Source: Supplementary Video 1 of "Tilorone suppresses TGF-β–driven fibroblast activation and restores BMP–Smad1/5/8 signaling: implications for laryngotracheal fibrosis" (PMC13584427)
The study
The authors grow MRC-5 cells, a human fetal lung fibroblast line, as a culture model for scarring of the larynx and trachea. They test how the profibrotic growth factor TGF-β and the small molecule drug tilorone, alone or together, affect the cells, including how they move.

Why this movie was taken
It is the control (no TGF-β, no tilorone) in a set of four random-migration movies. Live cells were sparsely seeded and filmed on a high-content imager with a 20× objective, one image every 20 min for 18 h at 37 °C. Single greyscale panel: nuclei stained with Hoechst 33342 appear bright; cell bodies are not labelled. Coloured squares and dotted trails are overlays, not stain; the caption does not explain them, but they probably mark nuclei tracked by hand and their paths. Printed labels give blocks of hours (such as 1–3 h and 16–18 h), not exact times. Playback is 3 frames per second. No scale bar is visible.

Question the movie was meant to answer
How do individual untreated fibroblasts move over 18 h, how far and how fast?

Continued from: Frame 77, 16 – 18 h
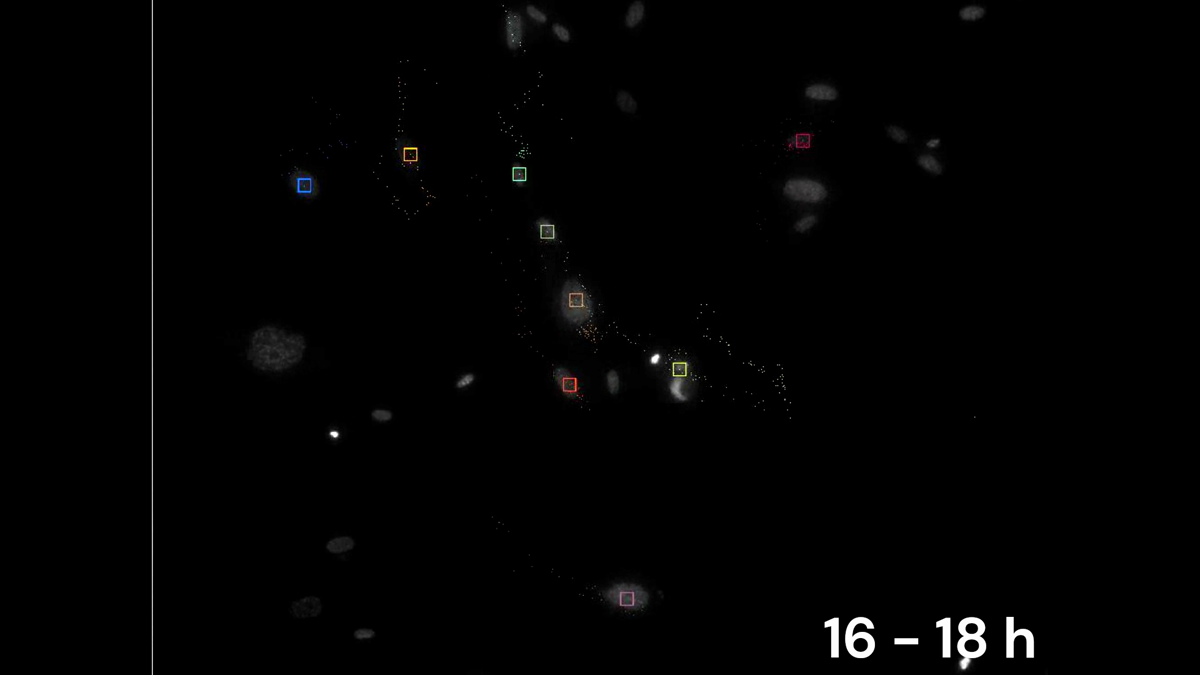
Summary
Untreated MRC-5 fibroblasts crawled singly, often changing direction and pace. Known fibroblast mechanics offer an explanation: Rac-driven actin protrusion, integrin grip and myosin II retraction carry the nucleus along. The movie shows only Hoechst-stained nuclei. At 1–3 h, cells stepped in unrelated directions, and a bright close pair probably became two daughters that drew about two nuclear lengths apart. At 4–6 h those two came back together, while other neighbours met, paused, turned or slipped past one another. A trio right of the centre shared a heading into 7–9 h, then broke up. At 10–12 h one member turned back, nuclei overlapped elsewhere, and a pair of large nuclei separated, showing two cells. Late in that block another former trio member's chromatin condensed within 20 min, with no change in total Hoechst, and it stayed compact to the end, over six hours. A second nucleus condensed around 15–16 h; both were probably dying. A third compacted at 13–15 h, partly relaxed, then ended as a bright crescent, so its fate is open. Most other cells kept moving. This fits intermittent, persistent crawling with repeated repolarisation and selective contact inhibition, though no polarity molecule was labelled.

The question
Partly answered. With stage drift removed, most marked cells end about 2.5–6.5 typical nuclear lengths from where they started. If a typical nucleus is 15–20 µm, that is about 40–130 µm net, or only 2–8 µm/h. Their drift-corrected paths are longer, about 10–23 nuclear lengths, or roughly 8–26 µm/h, because cells go out and return. Some of that path is jitter in the marking. The fastest steps, at 4–6 h, exceed two nuclear lengths in 20 min, about 2 µm/min, whereas other cells barely move for hours. The images are 20 min apart, but absolute speeds are not secure without a scale bar, and a probable identity swap in the upper cluster and few marked cells limit the averages. Comparing treatments needs the other movies.

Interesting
1. Contact has different outcomes: some cells reverse, while others pass or overlap. Head-to-side meetings are known to inhibit less than head-on ones (PMC4761371), so contact inhibition may depend on meeting angle or cell state. Passing is fairly certain; the mechanism is not. Membrane labelling, a Rac reporter and N-cadherin knockdown, scored by collision angle, could test this.

2. Two nuclei condense late without visible daughters, and at 16–18 h one body jumps together with two neighbours, one of them the crescent-shaped nucleus. Death is likely for the two, apoptosis less certain, and mechanical attachment a guess. Phototoxicity from Hoechst imaging cannot be excluded at high magnification (PMC11468280). A caspase-3/7 reporter plus low-light and Hoechst-free controls would test death and phototoxicity; adhesion labelling or laser cutting would test attachment.

3. Nuclear size varies severalfold, and so does total Hoechst: several large nuclei, including the largest, carry about five to seven times the signal of small ones, which supports polyploidy, although the images were scaled for display. The probable daughters also differ about 2.7-fold, so either the division was unequal or they are not sisters. The largest nucleus stays nearly still for hours, then glides steadily from 13–15 h; other large-nucleus cells migrate readily, so a link to motility is unproven. Calibrated DNA-content measurement, p21 and senescence-associated β-galactosidase staining, matched to drift-corrected tracks, could test it.

